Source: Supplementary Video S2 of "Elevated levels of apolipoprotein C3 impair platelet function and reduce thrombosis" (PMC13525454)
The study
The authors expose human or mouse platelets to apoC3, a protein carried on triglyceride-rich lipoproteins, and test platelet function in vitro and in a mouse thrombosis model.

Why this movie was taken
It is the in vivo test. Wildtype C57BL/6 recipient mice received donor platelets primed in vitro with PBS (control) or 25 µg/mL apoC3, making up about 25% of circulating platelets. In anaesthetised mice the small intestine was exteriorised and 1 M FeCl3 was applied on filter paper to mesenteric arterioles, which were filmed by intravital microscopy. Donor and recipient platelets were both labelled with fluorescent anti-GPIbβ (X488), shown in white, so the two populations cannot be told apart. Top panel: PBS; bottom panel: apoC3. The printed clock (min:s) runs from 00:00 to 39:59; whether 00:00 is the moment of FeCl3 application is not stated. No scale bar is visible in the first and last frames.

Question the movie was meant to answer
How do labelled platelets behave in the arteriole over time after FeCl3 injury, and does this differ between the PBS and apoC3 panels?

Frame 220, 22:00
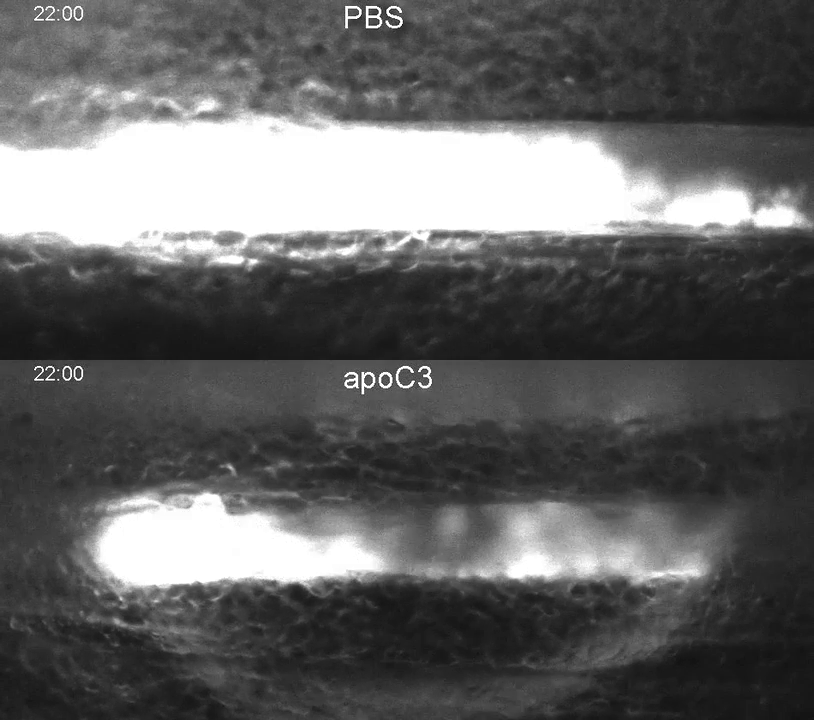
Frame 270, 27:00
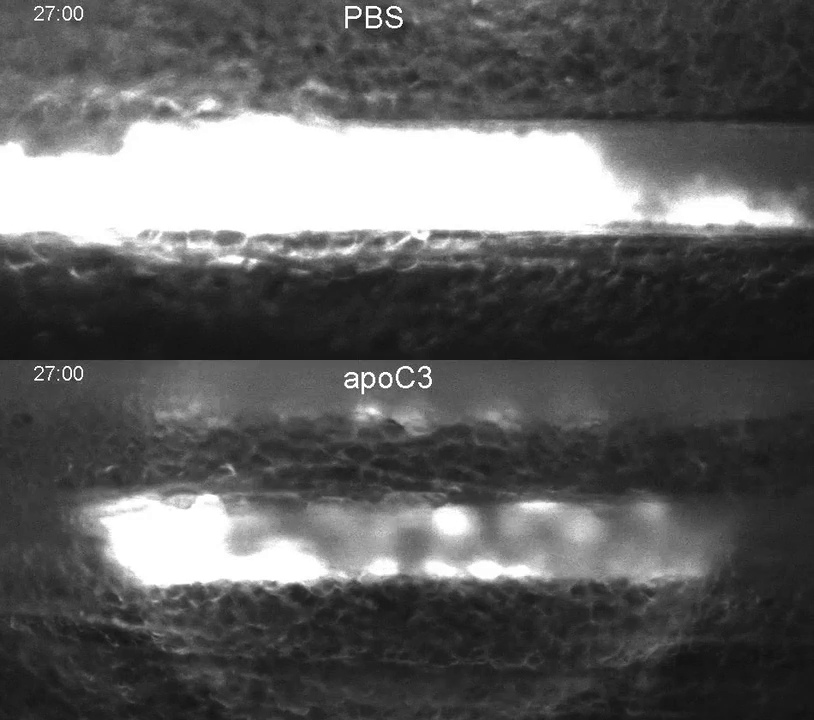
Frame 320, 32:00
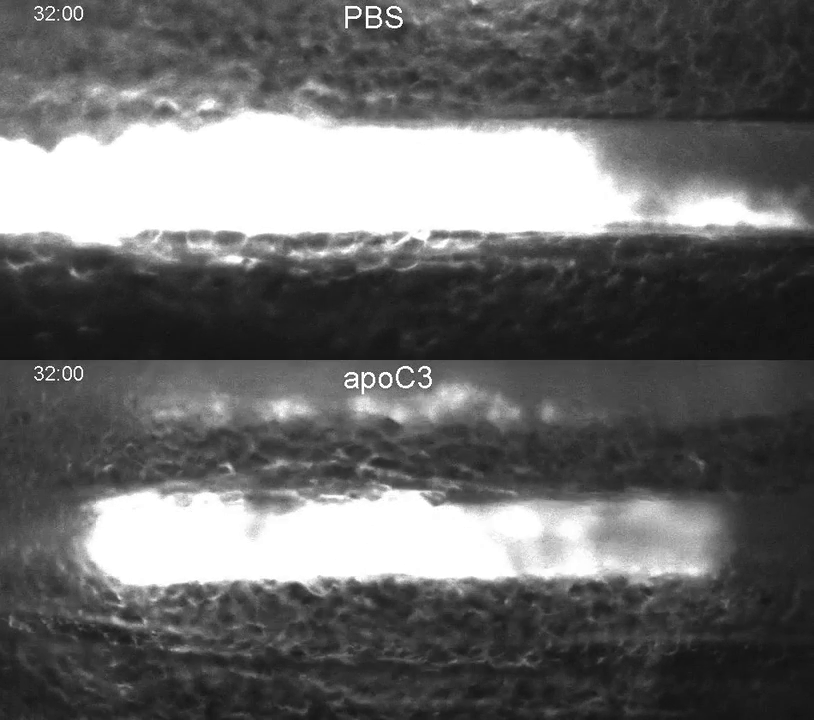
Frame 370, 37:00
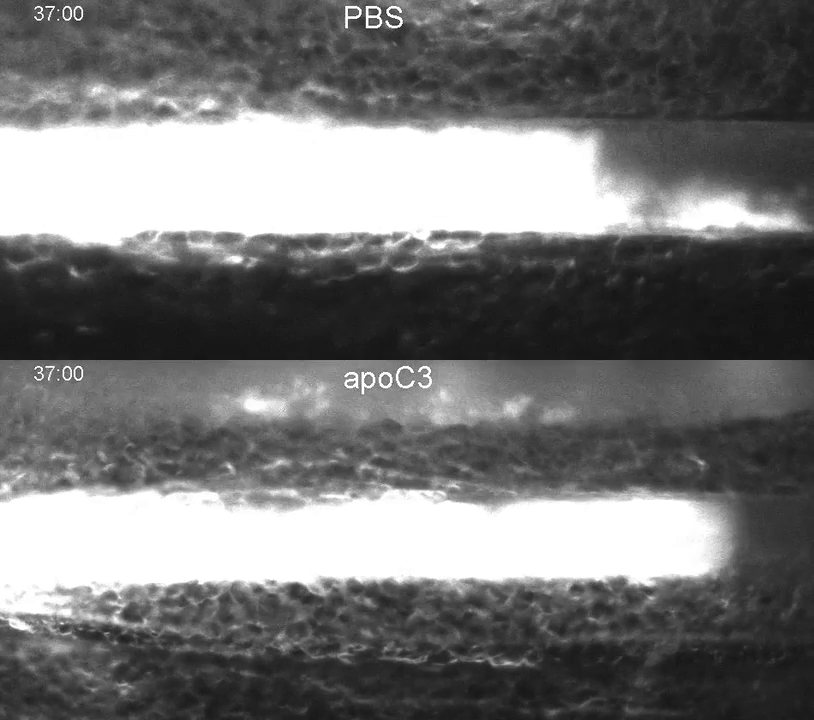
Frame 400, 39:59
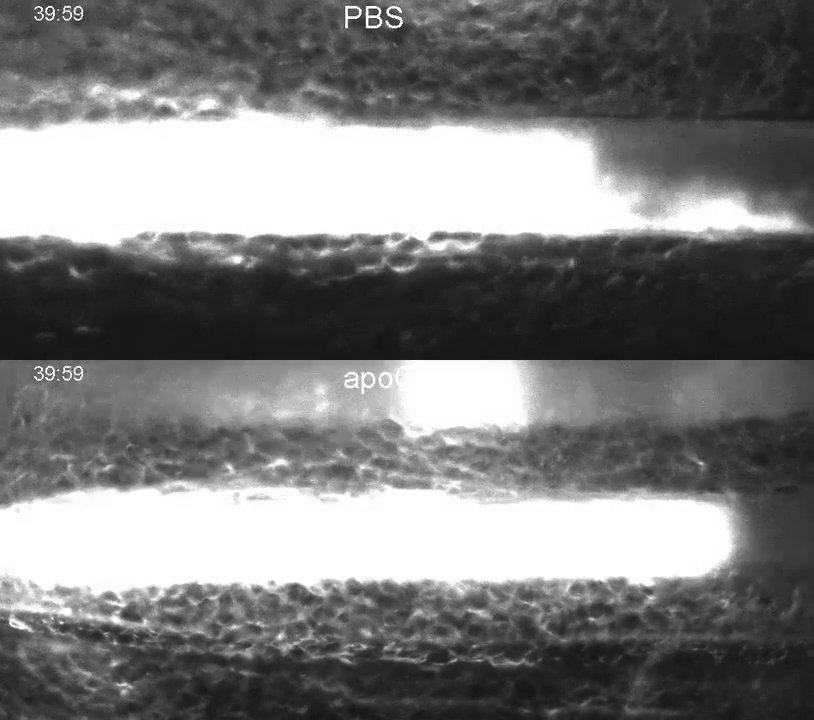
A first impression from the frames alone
The outward extension breaks off at the old injury margin in a direction that is hard to reconcile with the inferred flow. Seen: the dense end advances outward as a tapered, rounded nose (35:00) and leaves the view (36:30-37:00). By 37:30 this extension, longer than one lumen width, has gone, leaving a blunt face about where the dense end sat from 13:30 to 29:30. A cleft opens near the opposite end in the same interval, and the extension has regrown by 38:30-39:00. Inference: if flow runs from the dense end inward, as earlier drift suggested, a lost upstream piece must pass through a nearly filled lumen. Flow may instead have reversed or stalled, which is plausible in mesenteric arcades with collateral supply, or the extension may be a loose platelet column moved by residual flow. The break position suggests firm anchoring only on injured wall. This weakens the notes' confident reading of upstream growth.

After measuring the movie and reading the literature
Clot's outgrown end is lost and regrows
In one artery of a mouse given apoC3-treated platelets, the end of the clot that had grown past its usual edge vanished within 30 seconds and grew back within about a minute; it was the largest of eight such retreats, and the movie is too slow to show which way the piece left.

No tracer or flow record exists, and no image lies between 37:00 and 37:30, so the direction in which the piece left cannot be tested here. What follows is from one apoC3 vessel and one PBS vessel.

The loss itself is real. The dense left end grew out of view between 36:00 and 37:00. By 37:30 its edge stood at x=99, and by 38:30 it was out of view again. The visible piece lost was about 100 px, slightly more than the lumen height of 79-95 px. Saturation does not explain it: light scattered into nearby tissue fell from 174 to 61 at the left end and recovered. Tissue stayed fixed.

Two corrections matter. The file holds about 81 distinct images 30 s apart, each repeated about five times, so a piece could leave unseen. And the edge retreated by 20 px or more in 8 of 54 steps, though seven of these were only 23-43 px, and 10 steps advanced as far. The PBS clot, which also spread left out of view, never lost more than 3% of that region in one step after 14:00.

The new edge lies within the clot's usual range, but about 65 px outside the crest of the haze ring that may mark the paper. Firm anchoring on injured wall is an inference, not a measurement.

Flow most likely runs left to right. Interior texture creeps right in 31 of 37 pairs, and in 27 of 35 with saturated pixels masked. Bright material tends to appear left first, but that test is weak, p=0.064. Both measures come mostly from before the break, and from 29:00 the creep is weaker (9 of 13). While the nose grew outward two notches stayed fixed, so it grew at its outer face. This favours upstream growth, which the first reader thought the break weakened.

Some results go against simple downstream shedding. Whole-length dimming was clear in one of 8 retreats and partial in another; the 37:30 loss was mostly local, with small losses along the upper wall and right face. A saturated widefield view can hide a channel, so a filled-looking lumen need not be blocked. Brief reversal stays possible and unshown.

The authors already say aggregates 'appeared less stable' in this video and suggest embolism. Fig. 8 could not be opened. Loss of an occluding part with wall-bound platelets left behind is known in other models. I read this as a known kind of thrombus instability; whether apoC3 causes it cannot be judged from one vessel.

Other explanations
Stalled or reversed flow carrying the loose end left (about 23%): for, the mainly local loss in 37:30 and in most smaller retreats, and the nearly filled lumen; against, the outer face was growing at 36:00-37:00 and again by 38:00, and earlier creep runs right. Not excluded.

Flow right to left all along, the nose being a downstream tail (about 8%): for, a tail breaking downstream needs no paradox; against, rightward creep and left-to-right timing.

Retraction or compaction of the loose end (about 7%): for, blunt face afterwards; against, the 100 px step within 30 s and no gain of scattered light next to the new face (x 130: -21; x 190: -3.5). Smaller retreats of 23-43 px could include some compaction.

Artefact: misordered frame, stage shift or gain change (about 2%): against, tissue fixed, smooth sequence before and after, local rather than global change.

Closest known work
Nearest: PMC13525454 (source, opened): same movie; reports less stable aggregates and invokes embolism; does not describe upstream overgrowth or break position. Left as new: only the detail of where and when the end is lost and regrows, in one vessel.
PMC8619398 (opened by search terms): modified Folts model with cyclic flow after mechanical embolisation, and drug dissolution of the occluding part leaving small mural aggregates. Same: an occluding part is lost while wall-bound platelets remain. Differs: loss provoked by shaking or drug, other vessels.
PMC4281120 (opened by search terms): FeCl3 mesenteric arteriole assay, labelled platelets, followed 40 min or to occlusion. Same assay; no shedding described in the passages seen.
PMC10771506 (opened by search terms): embolisation treated as a rapid discrete drop in clot volume under flow; laser injury.
PMC3788741 (opened by search terms): slow-flow zones directly upstream and downstream of an arteriolar thrombus, which would allow loose accumulation at the upstream face; simulation.
PMC4627739 (opened by search terms): a model in which growth opposes the flow unless adhering platelets are moved by it; no embolisation in the passages seen.

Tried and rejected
1. Piston slide of the whole column (notch 494 to cleft 560): rejected as unproved; the cleft reopens a void seen at 560-577 at 35:00-35:30.
2. My first draft said earlier retreats dimmed most or all of the clot: withdrawn; clear in 1 of 8 retreats and partial in one more. The 28:30-29:00 dimming moved the edge only 106 to 119, below the 20 px cut-off.
3. 'Slow growth, sudden loss' pattern: rejected; 10 large advances against 8 large retreats.
4. Flow from lumen grey level left and right of the clot: uninformative, dominated by scattered light.
5. Drift in the neighbouring upper vessel: no direction (13 of 23 pairs). Interior at 29:00-35:30: weaker, 9 of 13 pairs.
6. PBS right tail: peak shift 0, static, no direction.
7. First registration script failed, rerun. Two figure requests failed.
8. Ten literature searches found no report of this break pattern, but they match titles and abstracts only and returned much irrelevant clinical work.

